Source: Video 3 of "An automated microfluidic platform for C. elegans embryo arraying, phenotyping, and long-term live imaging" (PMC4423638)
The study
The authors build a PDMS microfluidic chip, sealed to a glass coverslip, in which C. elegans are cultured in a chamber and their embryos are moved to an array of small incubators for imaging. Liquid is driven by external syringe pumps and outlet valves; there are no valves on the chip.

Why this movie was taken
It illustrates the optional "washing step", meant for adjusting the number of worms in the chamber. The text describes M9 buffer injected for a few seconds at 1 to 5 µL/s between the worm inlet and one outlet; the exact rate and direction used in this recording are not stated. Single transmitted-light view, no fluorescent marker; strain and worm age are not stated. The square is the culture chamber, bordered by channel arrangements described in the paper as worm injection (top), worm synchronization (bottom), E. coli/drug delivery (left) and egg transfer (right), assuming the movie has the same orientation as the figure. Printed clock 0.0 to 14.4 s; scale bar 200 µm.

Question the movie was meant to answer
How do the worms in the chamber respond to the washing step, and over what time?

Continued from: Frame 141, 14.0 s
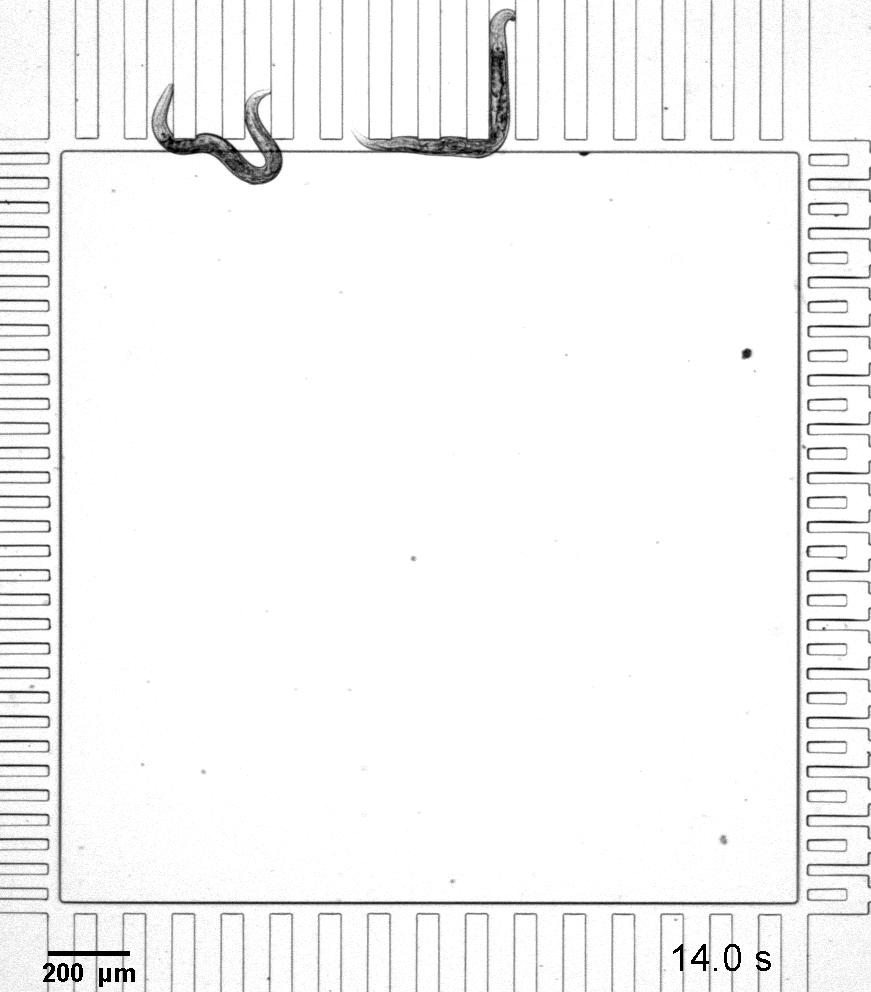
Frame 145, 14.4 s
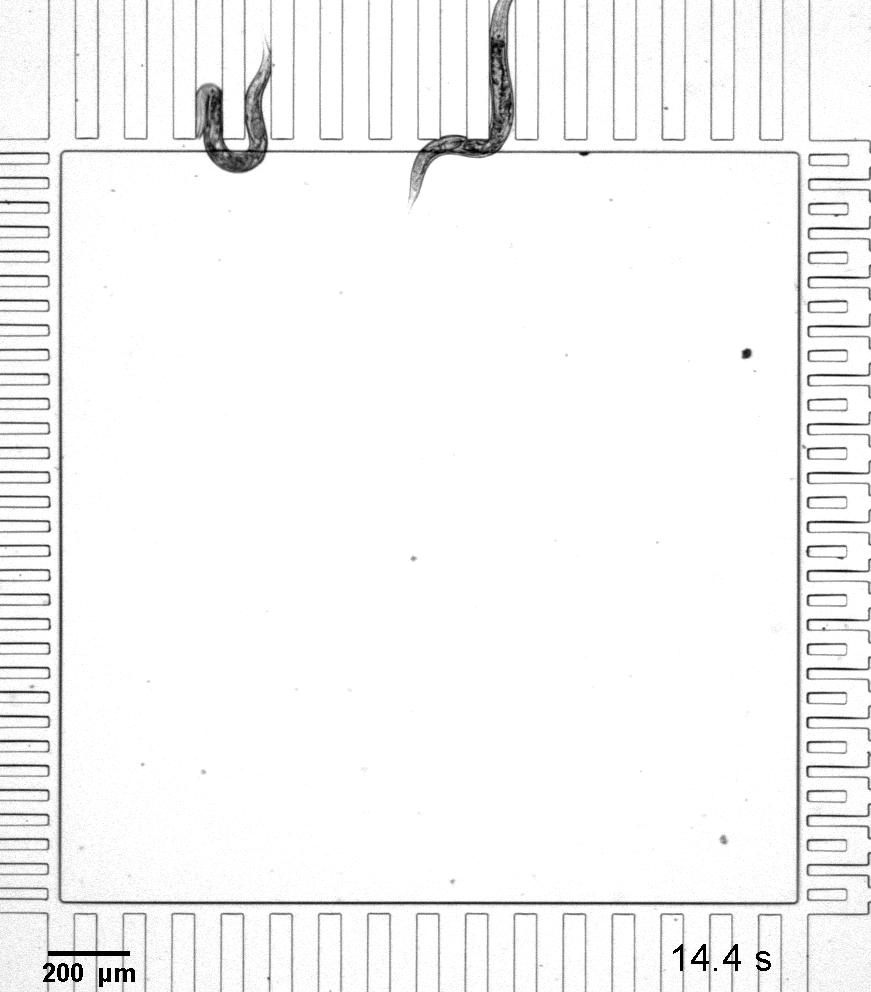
By 14.4 s the washing step has carried seven of the nine worms out of view, and the last two still straddle the posts, moving actively. The worm entering head-first straightens its hooked head, which passes out of view, but its gut advances only about 25 µm. Its tail swings roughly 0.2 mm back into the chamber by 14.2 s. As this opposes the outflow, body-wall muscle probably drives it.

The other worm swings its head out of its gap, perhaps also by muscle, until its neck bulges into the next gap. Between 14.3 and 14.4 s that bend is drawn in by about 0.1 mm as a hairpin, roughly 1 mm/s, the head folding back beside it, while its tail goes about 0.08 mm deeper. The speed suggests drag. Now wrapped round one post, it is still held.

So far, drift began near 2.5 s but removal only around 9 s, in bursts. Swimming did not overcome strong flow, anchoring delayed loss, and no shared escape response is evident.

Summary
Nine *C. elegans* swim in buffer by alternating dorsal and ventral body-wall muscle contraction, under motor circuits that pass bends along a pressurised, flexible body. Until about 2.5 s they swam on separate headings, at roughly 1–1.5 bends per second in those judged. M9 flow then added a shared drag toward the side whose long slits resemble the egg-transfer channels, and by 4.4 s worms in open fluid were being carried at about 1 mm/s with little change in posture, while bending continued in others. Walls, post gaps and neighbours held some back.

Transport nearly stalled around 5.6–6.5 s, when active bending dominated and one worm probably swam backward. From about 7.2 s, stronger drag (over 2 mm/s in one worm) packed the group into the corner beside the presumed worm-injection side. The first worm entered that side's gaps after 8.0 s and had almost gone by 9.2 s. Others followed in bursts, tail-first, head-first or folded. By 14.4 s seven had left view and two straddled posts, still moving. Both then lost their holds: one slid out head-first from 14.6 s, its tail tip visible until about 15.4 s, and the other came off its post tail-first and was gone by 14.9 s. The chamber then stayed empty to the end at 16.4 s, so the wash was complete.

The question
The physical outcome is clear: worms kept bending but could not outswim strong flow. Drift began near 2.5 s, the group was at or moving toward one side by 4.4 s, packed at the outflow by 9.2 s, two remained at 14.4 s, and all nine had gone by about 15.4 s. Most removal therefore took some 6 s after a similar time of drifting and packing. Anchoring delayed loss but prevented none. Gap size probably decided where worms left: side slits of about 33 µm held tapered heads and tails, whereas gaps of about 65 µm at the exit passed bodies about 55 µm wide. The frames at 0.0, 4.4, 9.2, 14.4 and 15.5 s show this sequence, and 6.1 s shows the active lull.

The behavioural response is unresolved. Coils, reversals and head sweeps differed between worms, so no shared escape response is evident, but flow, contact and muscle cannot be separated. Flow rate is unknown, there is one recording without a no-flow control, and because the chip seems mirrored or rotated relative to the figure, calling the exit the worm-injection side remains an assumption.

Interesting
1. One worm reversed and re-oriented after entering the crowd (5.6–7.1 s), with bends travelling headward, as in backward locomotion driven by AVA and A-type motor neurons [PMC5780044]. Contact might have engaged touch neurons and this circuit. I am moderately confident of the reversal, because a body pulled tail-first round a neighbour could look similar, and unsure of its cause. Calcium imaging of AVA, and touch-defective *mec-4* mutants under matched flow with and without neighbours, would test this.

2. Worms held in gaps by head, tail or both ends resisted drag for seconds, and the last two straddled posts for about 2 s before being pulled through. This could be active bracing or passive snagging. The holding is clear; muscle's role is uncertain. Comparing paralysed with active worms at equal flow would separate them.

3. Most packed worms scarcely changed posture at 8.3–8.9 s, then bent again. Load or crowding may block bending, or mechanical feedback may pause the motor circuit. I am moderately sure of the pause, less so given the overlap. Imaging muscle calcium in single, restrained worms during flow steps would show whether contraction continues against the load.

